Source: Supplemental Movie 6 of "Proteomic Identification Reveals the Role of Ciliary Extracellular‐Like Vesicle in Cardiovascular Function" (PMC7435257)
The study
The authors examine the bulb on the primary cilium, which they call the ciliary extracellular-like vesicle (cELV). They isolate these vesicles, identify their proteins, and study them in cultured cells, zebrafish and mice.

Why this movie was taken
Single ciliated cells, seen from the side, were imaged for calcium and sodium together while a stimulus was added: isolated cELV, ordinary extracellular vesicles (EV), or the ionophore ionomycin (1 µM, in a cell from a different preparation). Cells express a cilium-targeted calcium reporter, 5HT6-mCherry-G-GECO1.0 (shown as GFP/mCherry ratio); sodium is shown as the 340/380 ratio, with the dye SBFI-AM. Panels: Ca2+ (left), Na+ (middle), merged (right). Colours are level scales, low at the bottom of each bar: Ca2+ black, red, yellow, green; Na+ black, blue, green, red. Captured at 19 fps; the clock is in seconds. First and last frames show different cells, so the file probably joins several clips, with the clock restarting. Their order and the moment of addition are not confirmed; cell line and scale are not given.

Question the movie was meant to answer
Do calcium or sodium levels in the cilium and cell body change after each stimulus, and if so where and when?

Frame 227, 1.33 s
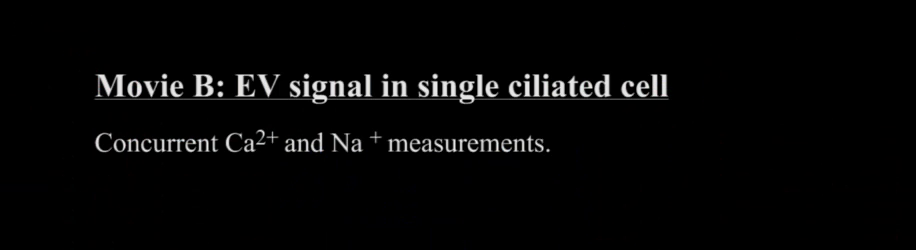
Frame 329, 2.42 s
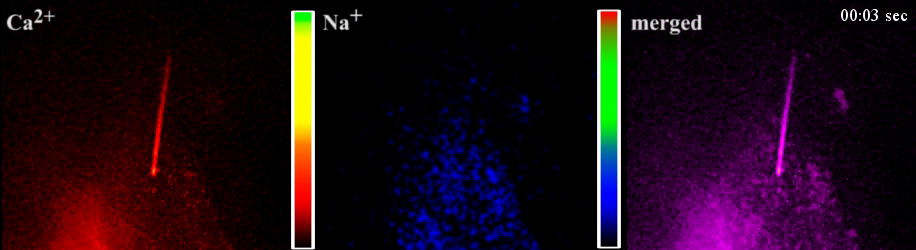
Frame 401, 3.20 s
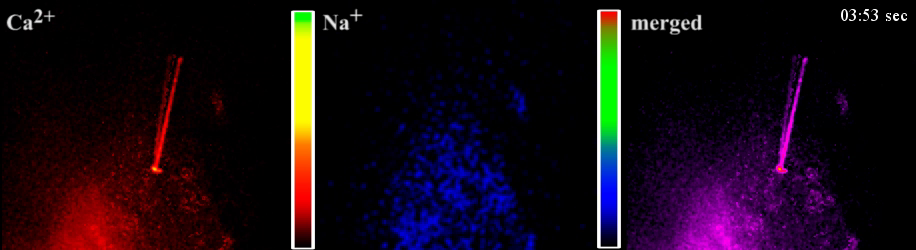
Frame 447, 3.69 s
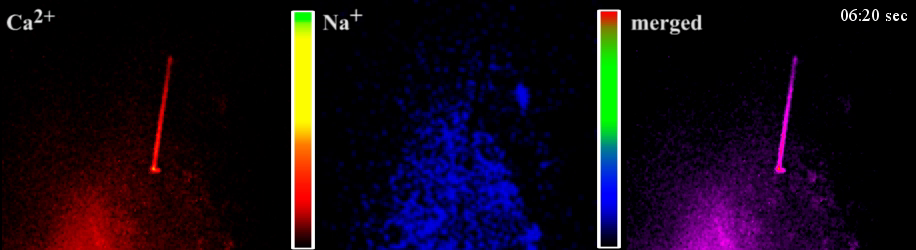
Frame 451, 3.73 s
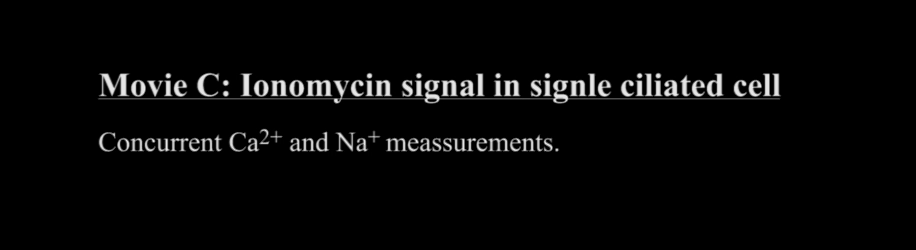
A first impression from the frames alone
A stationary body beside the EV-cell cilium carries both signals, and they drift in opposite directions. Seen: a small body, not covered in the notes, stays at nearly the same place for about 6 s. Its G-GECO signal is clearest soon after the clip starts and is almost gone by the end. Its SBFI signal stays and looks strongest in the last image (clock 6.33 s). Established: a free submicron vesicle should jitter or drift over seconds. Inference: it is probably tethered, adherent or part of an out-of-plane cell. If the G-GECO signal is real, the membrane came from a reporter-expressing cell, for example a shed ciliary vesicle or a neighbour's ciliary tip, rather than unlabelled added EV. Falling calcium with rising sodium could mean exchange or leak. Bleaching, focus, debris and recycled SBFI images are simpler alternatives.

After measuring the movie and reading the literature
Opposite drift in stationary body is panel artefact
In the one clip available, a small particle really does sit still beside the cilium, but its apparent loss of calcium while sodium rises is mostly one abrupt change in how the calcium panel looks, and the paper's own separate images show its green signal brightest, not dimmest, at the end.

This rests on one body in one clip, and the deciding tests (raw channels, z-stack, no-EV control) cannot be run.

In the EV clip a small oval body sits beside the upper cilium, and the first reader saw it lose calcium while gaining sodium. The body is real. It stays within a few pixels in both panels, roughly 0.3 um by the paper's scale bar, although its two centroids shift in opposite directions. A free particle of this size should wander further in six seconds (established physics), so adherent, tethered or out-of-plane is a fair inference.

A steady opposite drift is not there. Calcium-panel signal in the body has no trend with time. It is flat from frame 351 to 437, then drops from 26.9 to 8.0 between consecutive sampled frames, where the texture of the whole panel changes. The early peak is a similar step at frame 341, where background, cilium and body jump together. It does end below where it began (5.7 against 12.6).

Between 341 and 437 the calcium and sodium panels share frame-matched speckle (median correlation about 0.45, against 0.12 for unmatched frames), in most but not all frames. Before and after, they hardly do (0.19, 0.10). The calcium signal lost at 439 has the sodium image's pattern (r = 0.86). I infer that a component common to both panels was removed. It accounts for about 60% of the body's drop. The rest is body-specific: equally bright pixels elsewhere fall far less, so mCherry loss or a focus change probably contributes. Sodium images are also reused while calcium images advance, and the merged panel is recoloured calcium.

The sodium display does rise in the body, about 2.4-fold, as in the corner blob and the dim region above the cell; the cell body rises 1.7-fold. It is not specific to the body.

Figure S4b shows the body's GFP weak at 4 s but brightest at 6 s, when its mCherry has almost gone. By eye, this points away from a falling GFP/mCherry ratio. The GFP and sodium panels there share the body's outline and single dots, so they may not be independent either; both are collected at 510 nm.

Identity is open. The added EV came from CD63-GFP cells, so green signal does not prove a reporter-expressing source. A shed ciliary fragment, as documented elsewhere, or autofluorescent debris remain possible. Movies S4 and S7 offer no Ca/Na test. Verdict: real stationary body; opposite drift most likely an artefact.

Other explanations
(1) Real Ca loss with Na gain (exchange or leak): about 3%. For: Ca lower at the end than the start, Na rises. Against: no Ca trend in 351-437, GFP brightest at 6 s. Deciding test, raw ratios, cannot be run.
(2) mCherry bleaching or focus change of the body: about 50% as a contributor, about 15% as the sole cause. For: body-specific excess loss; mCherry almost invisible at 6 s. Against as sole cause: one-frame step with loss of shared speckle; mCherry already faint at 0 s.
Identity (untested, separate question): (3) shed reporter-bearing ciliary fragment or neighbour's tip, about 25%. For: red and green signal. Against: no link seen; red may be autofluorescence or bleed-through. (4) Clump of added EV, about 20%. For: EV came from CD63-GFP Tg737 cells, and SBFI emission is also collected at 510 nm. Against: mCherry signal; larger than the paper's 237 nm cELV; visible in merged and Na at frame 329. (5) Autofluorescent debris or out-of-plane cell edge, about 50%. For: seen in every channel, stationary. Against: no blank channel to test it.

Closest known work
Nearest, PMC7435257 (source; passages, supplement, Figs S4-S5 opened): the same body is pictured, not discussed; its GFP row does not fit falling calcium. PMC6699714 (opened in passages): shed cilia and ciliary fragments seen live, carrying membrane and axoneme markers and drifting off; like rival 3, but no ion imaging and not stationary. PMC9438925 (review, opened in passages): ciliary EVs shed from tip, shaft and base; no opposite Ca/Na drift in the passages read. PMC8077156 (opened; passages returned were mostly references): ciliary versus cytosolic EVs; no Ca/Na imaging found there. PMC11724091 (abstract opening only, not opened): actin-dependent ciliary ectocytosis. None retrieved reports Ca and Na in one tethered body. What is left as new is not biology: only that this clip's panels are not independent.

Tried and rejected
Uniform dimming or gain as sole cause: rejected; equally bright pixels elsewhere do not match the body at either step. Na saturation: none above 245 in the frames sampled. Merged panel as an independent check: rejected, it is recoloured Ca. Noise-sharing control in the cELV and ionomycin clips: best offsets fell on the edge of the search range, so unusable; unmatched frames of the EV clip were the only control. Not run: pixel measurement of Fig. S4b (by eye only), tracking in Movies S4 and S7 (sampled only).

